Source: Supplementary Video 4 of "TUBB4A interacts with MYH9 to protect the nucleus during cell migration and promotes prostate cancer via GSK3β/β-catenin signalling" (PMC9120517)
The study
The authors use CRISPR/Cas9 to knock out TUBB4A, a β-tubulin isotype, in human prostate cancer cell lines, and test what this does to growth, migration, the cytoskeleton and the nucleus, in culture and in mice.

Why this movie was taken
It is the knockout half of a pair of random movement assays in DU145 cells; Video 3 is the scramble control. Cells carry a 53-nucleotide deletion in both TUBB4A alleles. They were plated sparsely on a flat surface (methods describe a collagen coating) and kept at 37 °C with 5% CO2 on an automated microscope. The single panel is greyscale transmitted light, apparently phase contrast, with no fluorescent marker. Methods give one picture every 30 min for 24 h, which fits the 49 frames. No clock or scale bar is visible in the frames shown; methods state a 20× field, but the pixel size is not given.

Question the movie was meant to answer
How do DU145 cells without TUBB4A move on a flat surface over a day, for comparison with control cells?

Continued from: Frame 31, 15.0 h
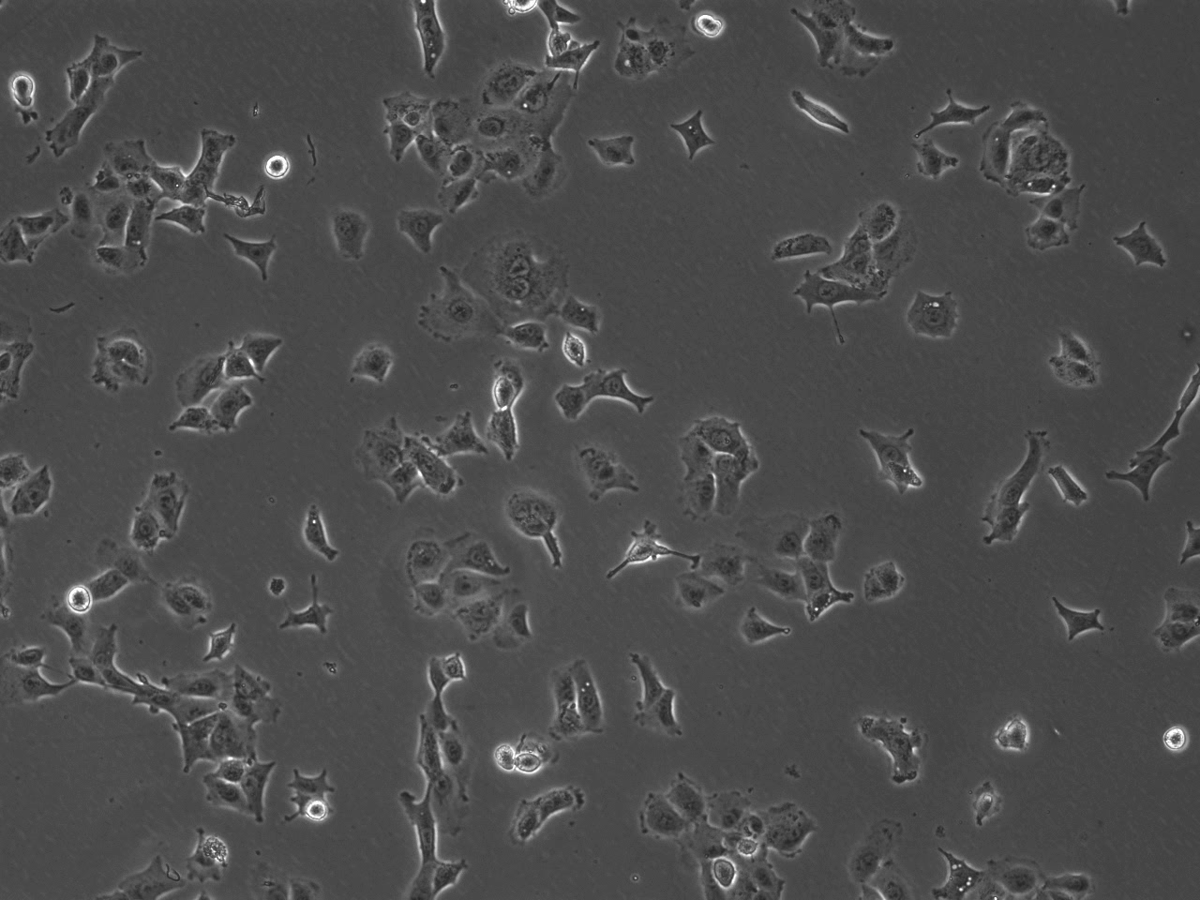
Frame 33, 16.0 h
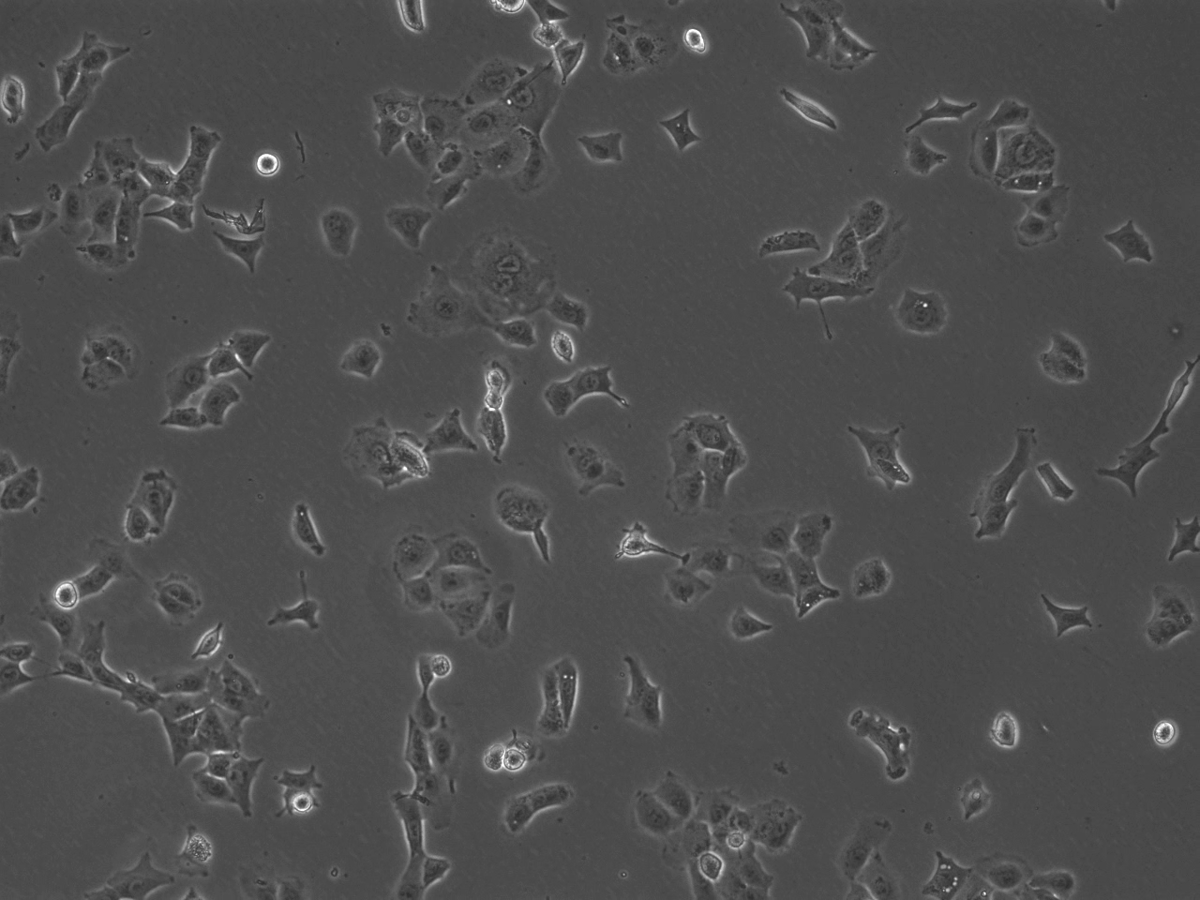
The knockout culture begins to slow down, and the cause is probably outside the cells. Between 14.5 and 15.5 h the whole field shifts and then creeps on, phase contrast falls, and the change between successive frames drops from about 0.20 to 0.12 (one minus image correlation after removing drift). The scramble control movie shows a shift, contrast loss and slowing at the same frames. A shared disturbance, perhaps cooling, therefore fits better than loss of TUBB4A, although no temperature is recorded.

Division still proceeds where it had begun. In the central elongated pair, the upper cell is a single bright oval until 15.5 h and shows two stacked lobes with a tight waist by 16.0 h, probably cut by an actomyosin ring. At the top of the lower column, an angular cell becomes a ball by 15.5–16.0 h, as in mitotic entry, but detachment could look the same.

Interphase cells start to contract. The star-shaped cell keeps its arm on the neighbouring island but pulls in the opposite one between 15.5 and 16.0 h, probably as rear adhesions release and myosin shortens the process. In the island left of centre, an elongated cell shortens and thickens against its flat neighbour. The long-rounded cells at left remain unsplit.

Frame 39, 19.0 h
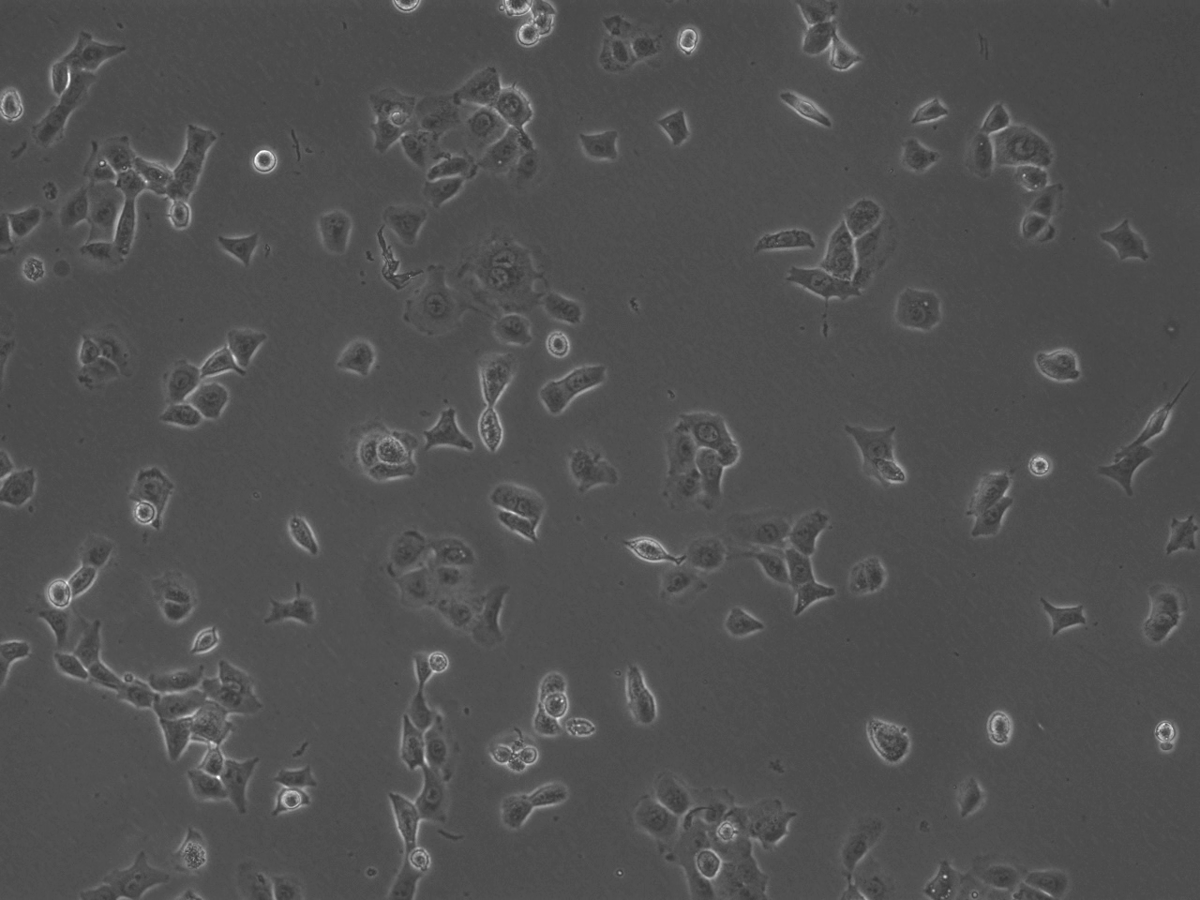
The knockout cells fall nearly still: the change between successive frames sinks from about 0.12 to 0.06, under a third of its level before 15 h, and what remains is mostly contraction. A dumbbell-shaped cell at lower right pulls one end in between 16.5 and 17.0 h and stays a compact teardrop; beside the central island, a tailed cell draws its tail in along its large neighbour; and the long cell at right shortens after 17.5 h. Rear adhesions probably let go while myosin pulls, with no front advancing equally. Scramble cells slow and pull in over the same hours, so neither can be credited to TUBB4A loss.

The cleavage begun at 16.0 h in the central pair appears to succeed: its two lobes remain separate bodies at 16.5–17.0 h and flatten with a border between them at 18.5 h. Cells can thus finish a division already under way.

Next to the long cell, a small rod-shaped cell becomes a ball by 17.5 h and has not split by 19.0 h. One cell of a lower-centre pair also rounds, and a small spindle-shaped body appears beside it at 18.0 h, either a daughter or an arriving cell. The ball atop the lower column remains unsplit after about 3 h, which suggests a stalled mitosis or detachment. The rounded cell left of centre sits within its flat neighbour's outline, probably overlapping it, though engulfment is possible.

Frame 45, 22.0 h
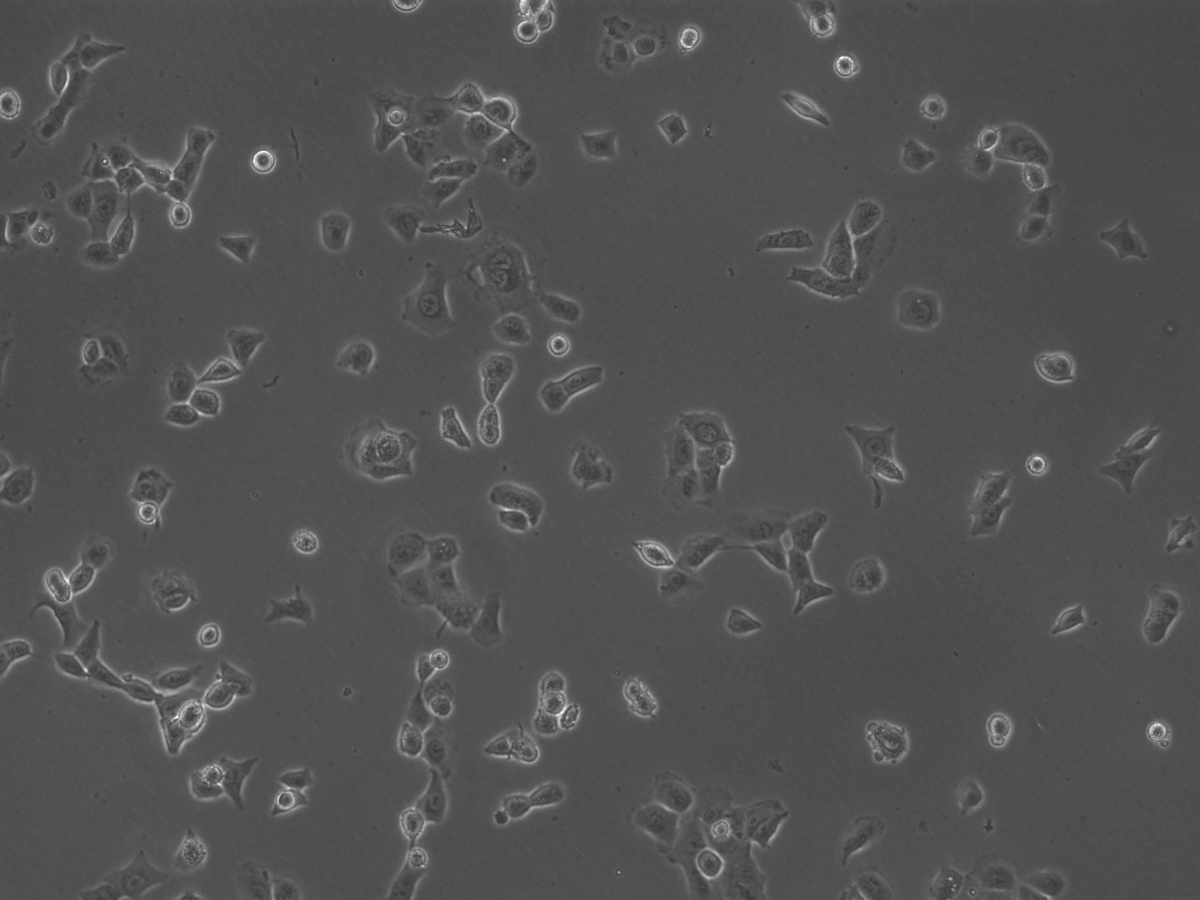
The knockout cells are now almost still, with change between frames about a quarter to a third of that before 15 h, and the activity left is slow loss of adhesion. At upper right, a triangular cell is a ball by 20.0 h; at left, an isolated spindle shortens into a rough-surfaced ball by 21.0 h. In the lower-left chain, one flat cell is thick and oval by 20.0 h and a second by 22.0 h. The three-pointed cell beside the dumbbell pair holds its shape until 21.5 h, then narrows within half an hour, as if adhesions failed under myosin tension.

I see no clear completed division, and the balls from about 16 and 17.5 h remain unsplit, far longer than the first division took. Mitotic arrest, detachment or death could each hold them there. Rough or lobed surfaces on several cells, including the dumbbell-derived cell at lower right, suggest blebbing. The scramble control is just as still, and daughters that formed there at 16 h also stay round, so a stress on the whole culture is likelier than an effect of TUBB4A loss.

Adhesion is not lost everywhere: in the lower-centre cluster, a round cell flattens by 20.5 h. A granular body leaves that cluster and lands on the lower column by 21.5 h, drifting rather than crawling.

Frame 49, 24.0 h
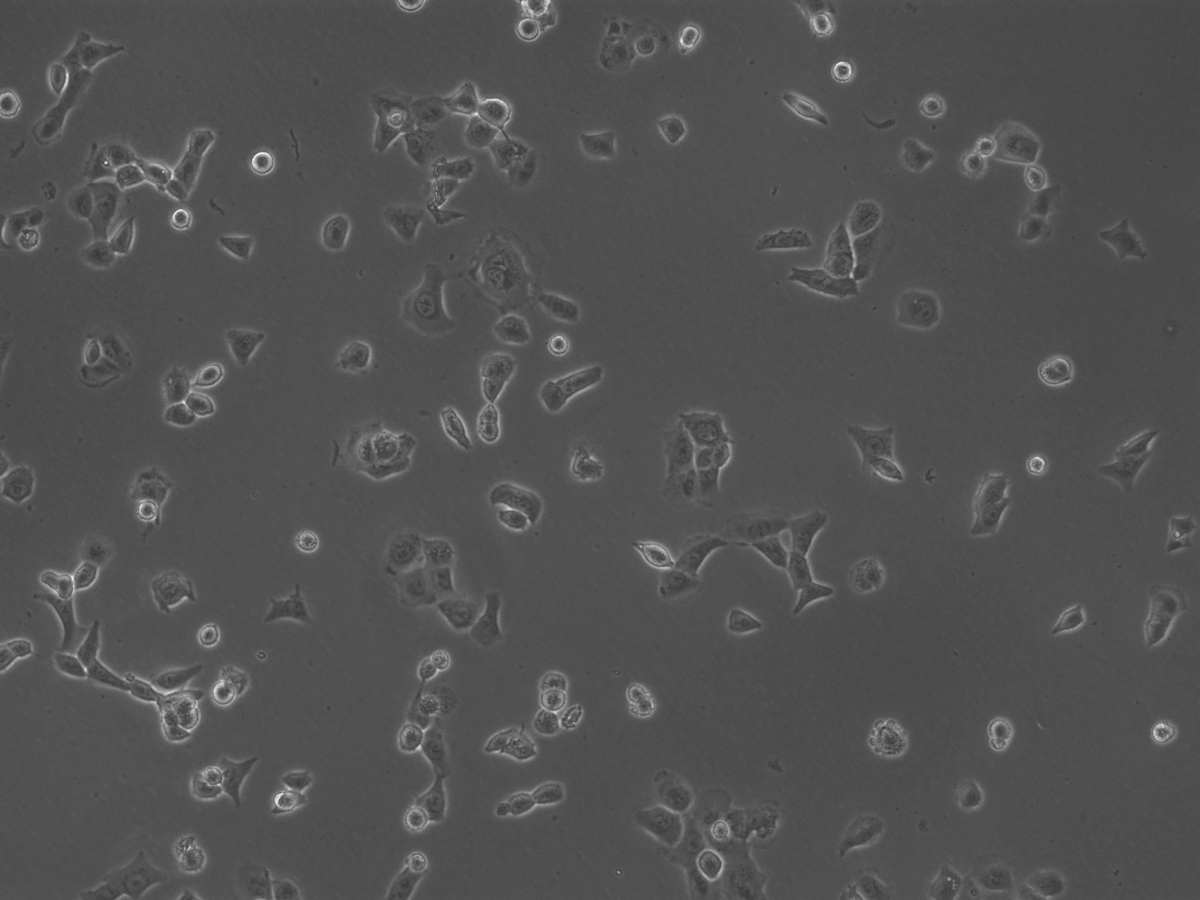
In the last two hours the knockout cells move little but keep slowly contracting, and adhesion now fails between cells as well as to the surface. At the base of the lower-left chain, a flat triangular cell pulls in by 22.5–23.0 h, leaving a knot of rounded bodies; its neighbour keeps its link until 23.5 h, then is a separate ball at 24.0 h. The lower column also parts near its bottom, where a thin thread between two balls is gone at 24.0 h. Residual myosin tension probably outweighs both integrin and cell–cell adhesion, although the central islands remain joined.

The balls formed at 20.0 h (upper right) and 21.0 h (left) are still unsplit, so arrest, detachment or death remains open. The lower dumbbell cell has a faint waist, and the long-rounded cell above the lower-left chain is bent into two lobes at 24.0 h; neither has clear daughters, and slow shrinkage is as likely as cleavage.

Over the day, these cells adhered, divided and occasionally travelled, yet most isolated ones stayed local. The scramble field ends equally still, so the late arrest says nothing about TUBB4A. Before 15 h, scramble cells changed roughly twice as much between frames, which fits slower knockout movement, but this is one field of each.

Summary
DU145 cells without TUBB4A still attach, spread, form contacts, polarise and divide, presumably with their remaining β-tubulins building microtubules and spindles. Between 0 and 2 h, many rounded cells flattened, probably through actin-driven protrusion stabilised by integrin adhesions. One cell rounded at 2.5 h and was two daughters by 3.5 h; others divided at about 4.5, 8–8.5, 9.5, 10.5 and 16 h, and early daughters re-spread within hours. Several roundings never gave clear daughters, including a central cell that formed a waist at 6.5–7 h and then flattened undivided. Up to about 15 h, most single cells extended and retracted projections locally, while a few travelled about a cell length. The clearest migrant left the central island with a fan-shaped lamella by 10.5 h and rejoined it by 15 h. From about 15 h the field shifted, contrast fell and the cells slowed; by 19 h they were almost still, and slow retraction and rounding made up most of the remaining change. The scramble control did the same at the same time, so this phase probably reflects a disturbance of the whole culture. At 24 h many cells were compact and some groups had parted, while the central islands stayed joined.

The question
The movie answers it for about 15 h. On this surface the knockout cells mostly stay local, and a minority make short moves that often end in contacts. In automatic tracks of isolated cells, median net displacement up to 14.5 h was about 0.6–0.7 of that in the scramble movie, and images changed roughly half as much between frames. This fits slower movement without TUBB4A, but the tracks are few, each genotype is one field, and half-hour sampling misses fast protrusion. After 15 h both movies are compromised and should not count towards speed or persistence. Replicate wells and a rescue are needed before the difference can be assigned to TUBB4A.

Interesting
1. Movement fell to about a third or less of its earlier level in both genotypes after a common shift at 14.5–15.5 h that then settled over a few hours. Cooling of the plate would explain the settling drift and the quiet cells together; loss of CO2 control or evaporation are alternatives. I am confident that the decline is shared, not of its cause. Log temperature and CO2, and repeat the assay with an uninterrupted 24 h.

2. Some cells stay round without dividing; one at upper left is round for all 24 h, and one at left from 12 h until it bends late on. The first probably never attached or is dying. Cells that rounded before the disturbance could be arrested in mitosis, but those that rounded later cannot be separated from the general slowing, and scramble daughters also stayed round. A DNA reporter with a viability dye and five-minute imaging would separate these.

3. At least two knockout cells probably attempted mitosis without clearly dividing: the central cell at 5.5–9.5 h, and a lower-right cell that elongated at 13 h and re-spread as one cell at 15 h. Both precede or coincide with the shift. Failed cytokinesis would leave binucleate cells and could feed the very large cells seen from the start; overlap or blebbing could mimic it. I am moderately sure neither gave separate daughters, not that TUBB4A loss is responsible. Count failed divisions and binucleate cells in both genotypes with labelled chromatin and membrane.

